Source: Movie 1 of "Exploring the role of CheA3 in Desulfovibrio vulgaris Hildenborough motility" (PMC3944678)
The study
The authors disrupt genes potentially related to motility, including three cheA chemotaxis kinase genes, in the anaerobic sulfate-reducing bacterium D. vulgaris, and compare the strains in soft agar plates, capillary assays, electron microscopy and wet mounts.

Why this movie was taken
It is one of three wet-mount recordings of live cells in liquid: wild type, a cheA3 insertion mutant, and that mutant carrying cheA3 on a plasmid (complemented strain). The files share one caption and the frames carry no strain label; by file order this one is probably the wild type, but this is unsure. Single panel, transmitted light, no fluorescent marker; contrast mode is not stated. It was filmed with a camera-phone held at the eyepiece of a Leica DM4000 microscope at 100x magnification, so the whole picture may shift or change focus. No scale bar, clock or frame interval is given; many of the 1115 frames are repeats.

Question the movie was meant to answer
Do cells of this strain move by themselves in liquid, and if so, how many and in what way?

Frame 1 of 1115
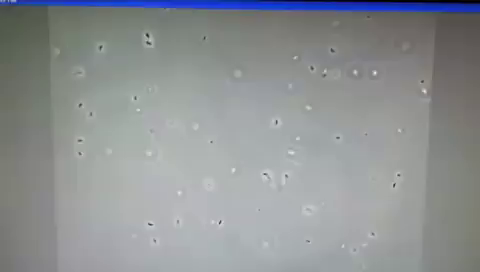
These are *Desulfovibrio vulgaris* cells suspended in liquid, small curved rods known from other work to swim with a single polar flagellum. An ion gradient across the membrane drives the rotary motor at its base. In the usual chemotaxis pathway, receptors control the kinase CheA, which phosphorylates CheY, and CheY-P acts on the motor to change its rotation and so the cell's swimming direction. This species has three cheA genes, and the comparison asks whether losing cheA3 alters swimming. This strain, probably but not certainly wild type, should show whether cells propel themselves.

The population is sparse and dispersed, roughly fifty to sixty cells, mostly single with a few close pairs that could be dividing cells or chance neighbours. They occupy several depths: focused cells appear as short dark rods with halos, while others are bright spots or faint rings because they lie above or below focus, so a cell that vanishes later may only have changed depth. The rods point in many directions, with no sign of alignment by flow.

Flagella are not resolved, and one frame cannot reveal motility. Swimmers must travel relative to their neighbours; Brownian motion would give only jitter, and drift or phone movement would shift cells together. Air exposure could also impair this anaerobe's swimming.

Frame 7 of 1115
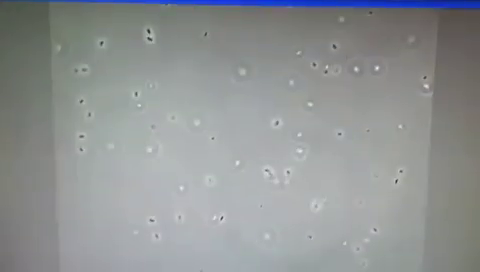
A few cells are now changing place relative to their neighbours, the first hint of self-propulsion, while most of the population is not swimming. Most rods keep their spacing and move together by nearly a cell length, which is the phone shifting. Against that background, two defocused cells right of centre, one level with the middle of the population and one below it, travel sideways by about a body length. A sharp rod near the centre moves a similar distance the other way from the common shift and tilts, and a rod near the left margin also leaves its place.

Nearby cells at similar blur stay put, and the directions differ, so one bulk flow does not easily explain this; rotating polar flagella probably do. Several movers do share a heading, however, so local flow or Brownian steps remain possible over so short an interval. The stationary majority may be stuck to the glass, or have idle motors, perhaps through oxygen exposure. Nothing yet reports on CheA3 signalling, since no reversals or turns are visible.

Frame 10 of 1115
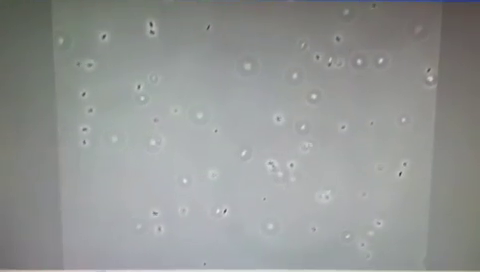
Most of the population still does not swim, but the same few cells probably keep propelling themselves. Nearly all the rods hold their spacing while the whole picture shifts by about a cell length. Many halos and apparent rod shapes sharpen or spread at the same moment, so they report refocusing rather than cell reorientation.

Measured against their neighbours, the two defocused cells right of centre are displaced sideways again by at least half a body length. Both look broken and double: the upper one is passing over a blurred ring-like cell that stays behind, and the lower one is probably reaching a small spot-like neighbour. A bright rod well to their left also gains roughly half a body length, in a somewhat different direction. The central sharp rod and the left-margin rod keep going too, each by half to one body length toward the bottom of the field.

Repeated displacement by the same cells, in differing directions, makes flagellar swimming more likely than random jitter or a single local flow. No reversal is discernible, so CheA3 control remains untested.

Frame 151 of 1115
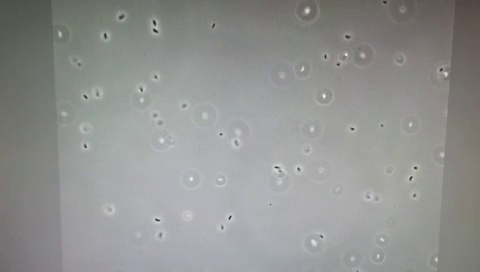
A minority of the cells are now clearly motile, probably driven by flagella, and their paths bend into circles. Near the middle, the bright rod that was moving earlier climbs, bends leftward and descends, about three-quarters of a counterclockwise turn while strongly defocused. Over the same ground a cell nearer the sharp-rod layer makes more than a full clockwise circle, passing a motionless dot. Both advance about a body length every four or five frames. In other bacteria drag beside a surface bends a swimmer into circles, because body and flagellum counter-rotate (PMC7834020); mirror-image circles at two depths suggest that cells follow two facing glass surfaces.

A larger group stays put. One upper-left rod spins smoothly clockwise on the spot, about three-quarters of a turn, while others merely pivot back and forth. It is probably held by its pole or flagellum, so its motor turns the body. One of two blurred upper-right neighbours slowly separates from the other and fades to a ring, which fits diffusion or sinking.

No path that can be followed backs up, leaving CheA3's role open.

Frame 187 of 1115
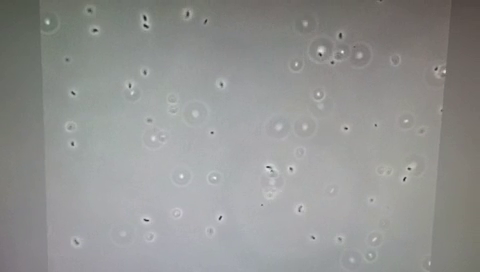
The motile minority is clearly self-propelling, most likely with rotating polar flagella, and the sense in which each cell turns follows its depth. Beside the central stationary dot, two cells that had overlapped swim apart, a sharp rod toward and past the dot and a halo-ringed cell the opposite way, which a shared flow cannot produce. The rod then bends clockwise onto a new heading, covering roughly ten body lengths, while the halo-ringed cell turns counterclockwise. A bright defocused cell near the top swings counterclockwise through more than a right angle. In the sharp-rod layer, a left-margin cell curves clockwise before leaving view, and a lower-left rod bends clockwise as it comes into focus.

The tracks curve smoothly without backtracking. Contact or Brownian rotation would not sort turning sense by depth, so drag at two facing glass surfaces is the likelier cause, with each motor turning steadily one way. CheA3's role remains open. Most cells still hold position; the upper-right ring is still beside its neighbour's place, as expected of a suspended cell that only drifts.

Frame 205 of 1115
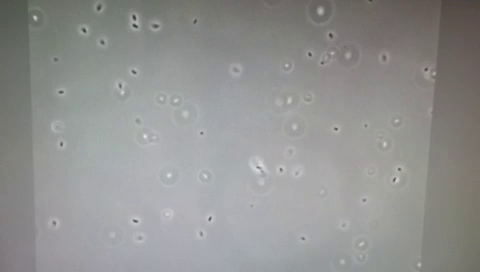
Swimming persists in the same minority: about a dozen cells make steady, directed runs while the stationary rods and rings between them keep their spacing. Most swimmers cover roughly three to six body lengths, moving a little further at each step instead of jittering, which fits continuous flagellar propulsion.

Many head toward the top of the field: a bright defocused cell leaves the stationary rod it overlapped, a lower-central rod climbs out of focus, and another passes through the central cluster. Some shared flow could bias these headings. But two upper-left cells travel the other way, one threading past a stationary rod, and similarly blurred neighbours do not move, so flow alone is unlikely.

The lower-left rod keeps changing tilt as it advances; its curved body probably wobbles as it counter-rotates against its flagellum, though Brownian rotation could contribute.

No track clearly backtracks. Such smooth runs may simply be shorter than the interval between motor switches, so CheA3's role stays untested.

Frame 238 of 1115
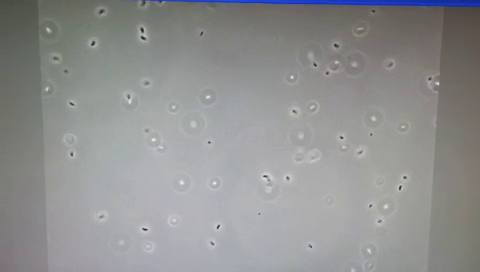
The swimmers keep propelling themselves along three-dimensional paths, most likely with flagella turning steadily, while the same stationary neighbours hold their spacing. An upper-left rod swims about ten body lengths toward the left margin, passing a motionless small cell. It changes from a dark rod to a ring and then a bright spot, so it crosses focal depths instead of gliding along the glass. A newcomer enters from that margin in nearly the opposite direction. In the upper middle, a ring advances toward the lower right and sharpens into a rod.

From the central cluster, a bright cell and a nearby rod both swim rightward and slightly upward. On the right, however, one defocused cell climbs while another leaves a rod pair downward, so shared flow cannot account for these runs.

A rod approaching the upper-left pair apparently turns about a right angle and continues past it. Contact or surface drag could deflect it as readily as CheY-driven motor switching. No track clearly backtracks, so CheA3's role remains open.

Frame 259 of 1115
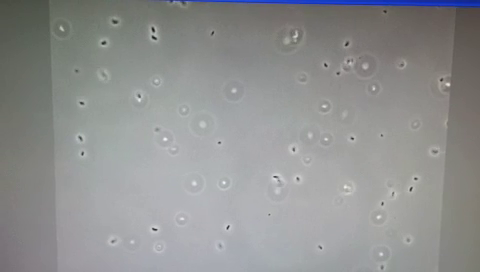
The swimmers keep running steadily, and one now shows that a swimming cell can turn without visibly stopping. On the right, a rod sets off sideways from beside the stationary cells, then bends through roughly a right angle over about eight body lengths, continuing past a motionless ring. This gradual arc suggests drag on a rotating body near the glass, as in other flagellated bacteria, or Brownian rotation, more than a motor switch: in many bacteria with one polar flagellum, switching makes the cell back up.

Nearby headings conflict, ruling out simple shared flow. A defocused cell climbs about five body lengths while another leaves a stationary rod leftward. Two cells that apparently overlapped diverge, one upward and fading, the other downward. Near the top, a newcomer descends to meet a cell that has moved upward.

The stationary majority still holds its spacing. No run clearly backtracks, so motor switches are probably infrequent on this timescale, and CheA3's contribution remains unknown.

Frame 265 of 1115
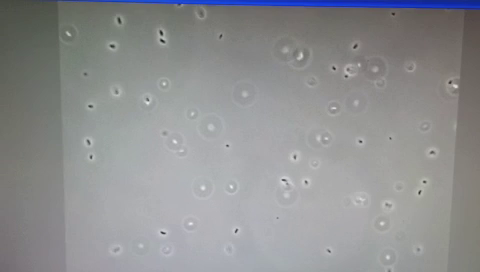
The same minority keeps swimming, probably on steadily rotating flagella, and encounters between cells leave the swimmers' speed largely unaffected. Near the top, the bright cell travels downward beside its defocused partner for two to three body lengths, while the partner slips sideways, so they separate without sticking. On the right, a rod swims down onto a stationary rod and they now overlap, while a defocused cell slides across a motionless ring; focus alone cannot show whether either pair touches.

Headings still conflict: two right-hand cells climb one to two body lengths, a bright cell below them descends, and several others go leftward, so shared flow does not explain them. An upper-left cell descends about two body lengths as its outline alternates between crisp and kinked, supporting body wobble, though exposure blur may contribute.

Most neighbours hold their spacing. No swimmer clearly backs up, but this short interval could miss infrequent motor switches, leaving CheA3's role unresolved.

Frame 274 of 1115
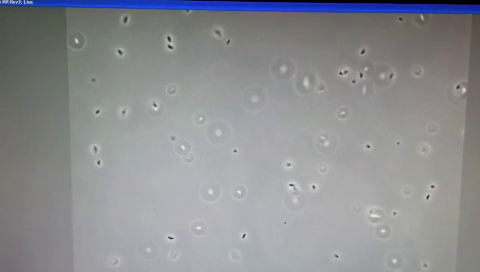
The minority keeps running, most likely on flagella, and the right-hand cluster now tests what happens after encounters: the rods that overlapped come apart. One stays near its old place while the other moves two to three body lengths leftward, to a stationary neighbour, so any contact did not make them adhere. Beside them a blurred cell climbs across the nearby ring and sharpens into a rod, and a defocused cell below climbs about three lengths.

Lower on the right, a swimmer leaves a small stationary cell and runs leftward into overlap with the bright cell, which moves down to meet it. The upper-left wobbling cell continues down two to three lengths, and the defocused top pair also descends, now spreading apart.

Headings therefore still conflict among fixed neighbours. An upper-left rod creeps upward only one length, but since about frame 200 it has been tracing a tight clockwise circle some three body lengths wide. It is therefore a slow swimmer circling in the sharp-rod layer, the strongest curvature yet, probably because it lies very close to the glass. No swimmer visibly reverses, so CheA3's role stays unresolved.

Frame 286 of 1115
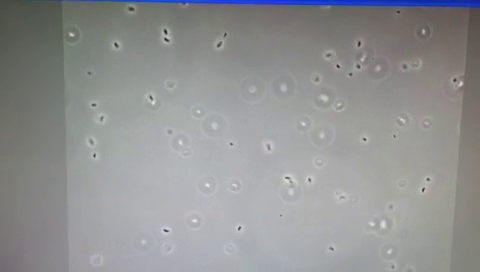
The same minority keeps swimming, probably on steadily rotating flagella, and cells that cross paths again come apart. On the lower right, the leftward swimmer leaves its overlap with the bright cell and runs four to five body lengths past a motionless ring, while the bright cell moves down onto another neighbour. Near the top, the brightest defocused cell swims between two stationary cells, and a blurred rod passes close beside a fixed one without being held.

The upper-left wobbling cell advances about three lengths, its heading bending from downward to leftward over successive steps. This smooth arc fits surface drag or Brownian rotation better than an abrupt motor switch. The slow rod above it turns from upward to sideways, continuing its tight clockwise circle. Its body swings with its heading, so it is still propelled and not merely jostled. A fixed rod beside the wobbling cell's path only pivots back and forth.

Headings still conflict among stationary neighbours, and no run clearly backtracks, leaving CheA3's role unresolved.

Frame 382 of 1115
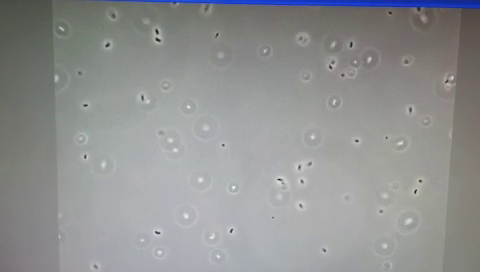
More swimmers now close full circles, supporting surface drag as the cause of the arcs. The defocused cell on the right climbs, bends leftward, descends past two stationary neighbours and swings back near its start, a counterclockwise loop roughly ten body lengths wide. A second defocused cell near the top closes a smaller one, about seven lengths wide, and then leaves. Their steps stay similar in length and turn the same way, unlike random Brownian rotation. Both are probably tracking a glass face away from the focal plane. At lower right a third strongly defocused cell starts a counterclockwise loop, while a cell in the sharp-rod layer near the centre arcs clockwise.

Early in the first loop its maker overlaps another defocused cell, which continues almost straight to the right margin, so shared swirling flow is unlikely. A rod entering from that margin passes a motionless ring and continues unhindered.

Most stationary cells keep their spacing, and the upper-left rod goes on spinning clockwise in place. No loop shows a reversal, suggesting sustained motor rotation in one direction; this does not identify CheA3's role.

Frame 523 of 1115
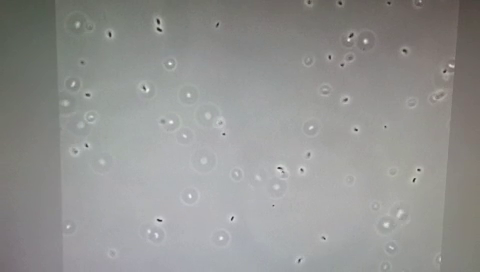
One deep swimmer now circles repeatedly, most likely on a motor turning steadily one way, while the suspended non-swimmers only diffuse. At lower right the strongly defocused cell makes almost two counterclockwise turns, about six body lengths wide and some seventy frames each, passing slower neighbours without sticking. Cells nearer the sharp-rod layer instead sweep clockwise, one close to the centre and one on the right, so depth still predicts turning sense. The upper-left rod spins nearly another full turn clockwise, as a held cell with a one-way motor would.

The paired upper-left rods and many other sharp cells keep their spacing and are probably attached. Many defocused cells that seemed fixed over shorter intervals creep about one to two body lengths in small steps: two bright cells near the upper right edge upward, one below them leftward while becoming a ring, and a pair at lower left together. On average they drift weakly toward the top, so slow flow may add to Brownian motion; no flagellum is needed.

No followed run backs up, so motor switching looks rare, but CheA3's role stays unresolved.

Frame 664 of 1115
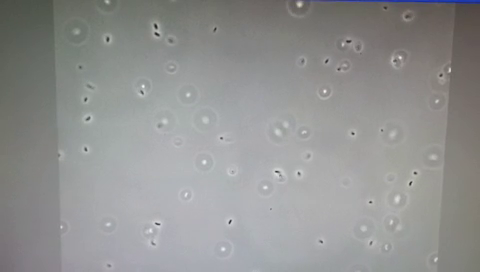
Suspended non-swimmers are changing depth, and some reach the layer of sharp rods, probably by Brownian diffusion with some sinking. Near the left margin, a ring-shaped cell stays beside the same two rods while it gradually condenses into a crisp rod. A ring at lower right likewise sharpens after creeping only about a body length. In the upper right, however, a ring becomes a bright spot, so refocusing alone cannot explain these opposite changes. A sharp outline therefore marks depth and need not mean anchoring.

The left-margin cell keeps switching orientation after it sharpens, and the rod above it pivots back and forth. Rotational diffusion, or a loose attachment by one pole, fits both; the upper-left rod, by contrast, keeps spinning one way.

The lower-right swimmer completes nearly two more counterclockwise loops in its deep layer. Elsewhere a defocused cell crosses from the centre toward the left and a rod near the sharp layer curves clockwise on the right. No path that can be followed reverses, so sustained one-way motor rotation remains likely and CheA3's role unresolved.

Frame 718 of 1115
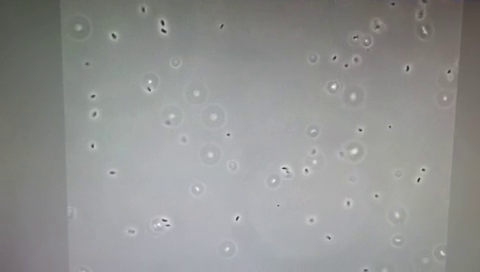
Swimmers at different depths keep curving in opposite senses, the pattern expected if cells circle along two facing glass surfaces. Three similarly defocused cells, one at the top and two on the right, turn counterclockwise in even steps. One of the right-hand pair is the cell that was looping tightly; its loop now opens into a wider arc that climbs, bends leftward and descends over about a dozen body lengths. A sharp rod at left instead curves clockwise, heading rightward, down, then leftward. Reversed motor rotation could also flip the curvature, but no tracked cell changes its sense of turning, so sustained one-way rotation is likelier. Similarly blurred neighbours barely move, arguing against swirling flow.

In the upper right, a swimmer crosses a suspended cell that has long held this place, lingers, then leaves up and leftward over about six lengths. As they overlap and part, the resident shifts down some two lengths and sharpens into a rod, then stays there. The passing swimmer probably pushed it, by contact or by the flow it makes, though sinking could have helped. With no visible reversal, CheA3's role remains unresolved.

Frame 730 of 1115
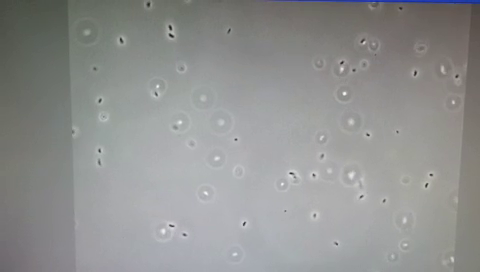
The swimmers keep circling, most likely with motors turning one way, and the clockwise sharp rod on the left continues its arc. Its heading, leftward at the last note, now bends upward over about four body lengths. Added to its earlier right-down-left path, that makes roughly three-quarters of a turn in one sense. On the right, two similarly defocused bright cells bend the other way, from down-left to straight down, while a cell at another depth passes across the lower one and diverges to its right. Mirror-image paths at different depths still favour drag at two glass faces. Other cells climb nearby, so downward flow cannot drive this.

Two overlapping cells on the upper right separate: one climbs about four lengths and the other barely moves. A lower-left rod leaves its close companion by one to two lengths, so those two were chance neighbours and not attached daughters.

No track clearly backs up; motor switching appears rare here, but CheA3's part in that remains untested without the mutant.

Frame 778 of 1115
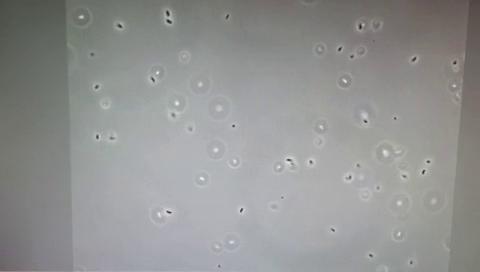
The swimmers keep circling, probably from sustained one-way motor rotation near the glass, and cells at the two depths again trace mirror-image arcs. In the lower right, the bright defocused cell moves down, right, then back up in even steps, a counterclockwise U-turn of roughly twelve body lengths. The clockwise rod on the left passes two stationary neighbours upward, then bends right, apparently completing nearly a full loop.

A second bright cell descends past a fixed rod and appears to change from bright spot to ring to crisp rod, so it crosses depths. Its path first bends counterclockwise, then slightly clockwise without a pause, as expected if it leaves one surface's drag for the other's, although Brownian rotation could do this.

A rod entering from the right margin runs almost straight down-left, nearly twice as fast as these circlers, possibly because it swims farther from glass. Stationary neighbours hold their places, excluding bulk flow. No track backs up, so CheA3's role remains unresolved.

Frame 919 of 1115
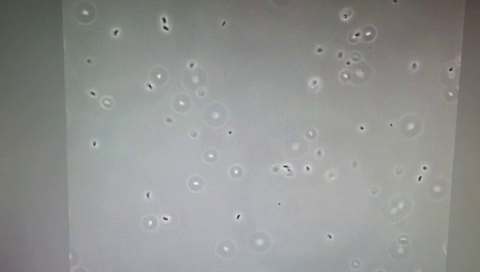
One swimmer now shows how strongly its path depends on depth. The rod that ran almost straight in from the right margin reaches the sharp-rod layer and there circles clockwise twice, each loop only about four body lengths wide and about forty frames long. It then opens into a wider clockwise arc, down, leftward and back up. It never pauses or turns the other way. A motor turning one way, with drag strongest beside the glass, explains both the tightening and the constant sense.

A strongly defocused cell traces the opposite arc, descending toward the same fixed rod and then turning right past it and a small fixed cell. It keeps its identity as a sharper swimmer crosses its path, so this is one counterclockwise turn. These mirror-image paths support two facing surfaces.

Suspended non-swimmers keep diffusing or drifting: an upper-right ring creeps up a body length and stays sharpened into a rod, while a bright cell below it rises about two. Most sharp rods hold position. Cells that meet here could be mistaken for one cell reversing, but each pair simply passes through, so CheA3's role remains unresolved.

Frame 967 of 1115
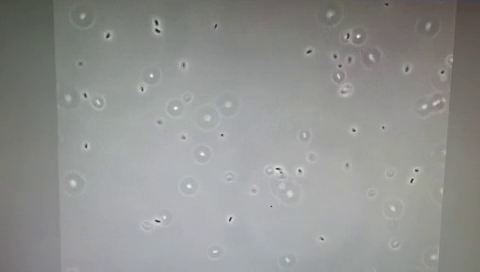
The swimmers at two depths again circle in opposite senses, most likely because motors turning steadily one way drive cells along two facing glass surfaces. In the upper right, a strongly defocused cell climbs and bends leftward over about eleven body lengths. A second runs rightward across a stationary rod, then bends upward. Both turn counterclockwise in even steps and their paths cross, so swirling flow cannot carry them. A ring-like cell nearer the sharp-rod layer makes the mirror-image turn, going up, over a group of stationary cells and back down without sticking. These paths continue the pattern without gaps in the tracks.

Another swimmer changes from ring to bright spot as it runs almost straight up and rightward, with longer steps than the leftward-bending circler. It is probably between the surfaces, where drag turns it less.

In that group, a suspended ring sharpens into a rod almost in place, consistent with diffusion or sinking. No tracked swimmer backs up, so CheA3's role remains unresolved.

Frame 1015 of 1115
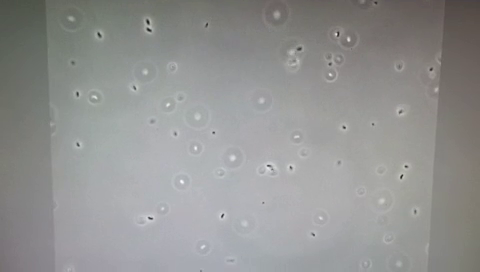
The swimmers keep circling, probably with motors turning one way, and a cell near the sharp-rod layer now appears to complete a clockwise loop. The ring-like cell, last seen coming down past the upper-right group, runs leftward, then bends back up over roughly a dozen body lengths. There it overlaps a strongly defocused cell that has passed above the group and curved counterclockwise, from up-left to down-left. A second clockwise path begins near the central cluster, where a rod sharpens, swims down and swings left near the bottom, so the link between depth and turning sense holds again.

At right, two bright cells pass each other; one heads for the margin while the other advances about four lengths down-left and sharpens into a rod, so it probably swims slowly toward the focal layer.

Several non-swimming rods blur into rings almost in place beside rods that stay sharp, so suspended cells probably diffuse out of this layer as well as into it. No swimmer visibly backs up, leaving CheA3's role unresolved.

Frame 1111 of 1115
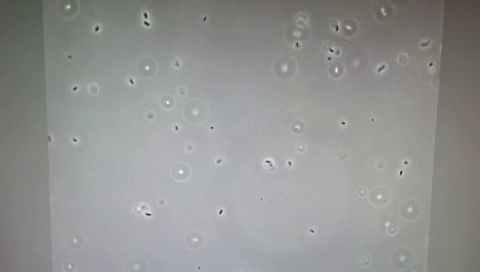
The swimmers keep circling, most likely on motors turning one way, and the ring-like cell near the sharp-rod layer now makes a second clockwise loop. It crosses the top of the stationary upper-right group, descends, slides back beneath it and climbs again without sticking. The right-hand cell that sharpened in the last note now turns clockwise within this layer, leftward, then upward, then up-right. It advances about one body length at a time, and its body swings with its heading, so thrust acts along the cell axis. A strongly defocused cell nearby bends gently the other way, so depth still predicts turning sense.

Beside them, a suspended non-swimmer sharpens and blurs almost in place while a neighbour stays sharp, fitting diffusion or tilting.

By the end of this recording, a minority swims in smooth, curved runs among attached or drifting cells. No reversal is evident, though brief ones could be missed; defining CheA3's role requires the mutant and complemented strain.

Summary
*D. vulgaris* cells in this wet mount form three groups: swimmers, suspended cells that diffuse or drift, and cells that hold position, probably on the glass. Swimmers are probably pushed by a polar flagellum, known from other work but unresolved here. From frame 7 a few cells moved relative to their neighbours. By frame 151 a motile minority was tracing smooth circles: cells near the sharp-rod layer mostly clockwise, strongly defocused ones mostly counterclockwise. This held to the end, as expected if rotating bodies feel drag at two facing glass surfaces. One deep cell made about five counterclockwise turns between frames 337 and 805. A rod that ran almost straight while defocused made two tight clockwise loops once in the sharp layer (778–919). An upper-left rod, held in place, spun clockwise about seven times during the recording. Meanwhile non-swimmers crept one to two body lengths (523), changed depth (664, 1015), and one was displaced as a swimmer passed (718). Times are frame numbers because the frame interval is unknown.

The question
The movie partly answers the question. Some cells of this strain clearly move by themselves: two neighbours swim apart in opposite directions (187), and swimmers take conflicting headings among cells that keep their places (205–286). About eight to ten can be followed swimming at any time among roughly sixty visible cells; short and edge tracks are missed, so about a dozen is reasonable. They usually advance about 1.5 picture elements per frame, a body length every four or five frames, on curved paths. In about 7,600 cell-frames of followed fast swimming, the three apparent reversals were all two cells crossing. Repeated frames could still hide very brief reversals. The strain is only probably wild type. The paper's other two recordings also contain self-propelled cells on curved paths, but they differ in framing and cell number and carry no labels, so they do not settle what CheA3 does.

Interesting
First, turning sense follows depth. Of short track sections that clearly turned, 113 of 120 near the focal layer were clockwise and 303 of 352 bright, defocused ones counterclockwise. Opposite glass faces probably impose mirror-image circling on motors turning one way; circling driven by drag beside a surface is established in other bacteria (PMC7834020). I am fairly confident, though depth is judged only from focus. Tracking cells in 3D in chambers of known depth would test this.

Second, reversals appear rare, unlike in *Pseudomonas aeruginosa*, whose single flagellum gives frequent back-and-forth runs (PMC4817248). The steadily spinning rod supports this, if its own motor drives it. CheY-driven switching may be infrequent in these conditions, or oxygen exposure may alter it. I am moderately confident that reversals are rare, but not of the cause. High-speed anaerobic recordings comparing wild type with each cheA mutant, with attractants added, would show switching rates.

Third, most cells do not swim. Idle motors, missing flagella, oxygen damage and attachment could each contribute. I saw no convincing case of a swimmer stopping and joining the fixed group. Flagellar staining of live cells, sealed anoxic chambers and non-stick glass would separate these explanations.

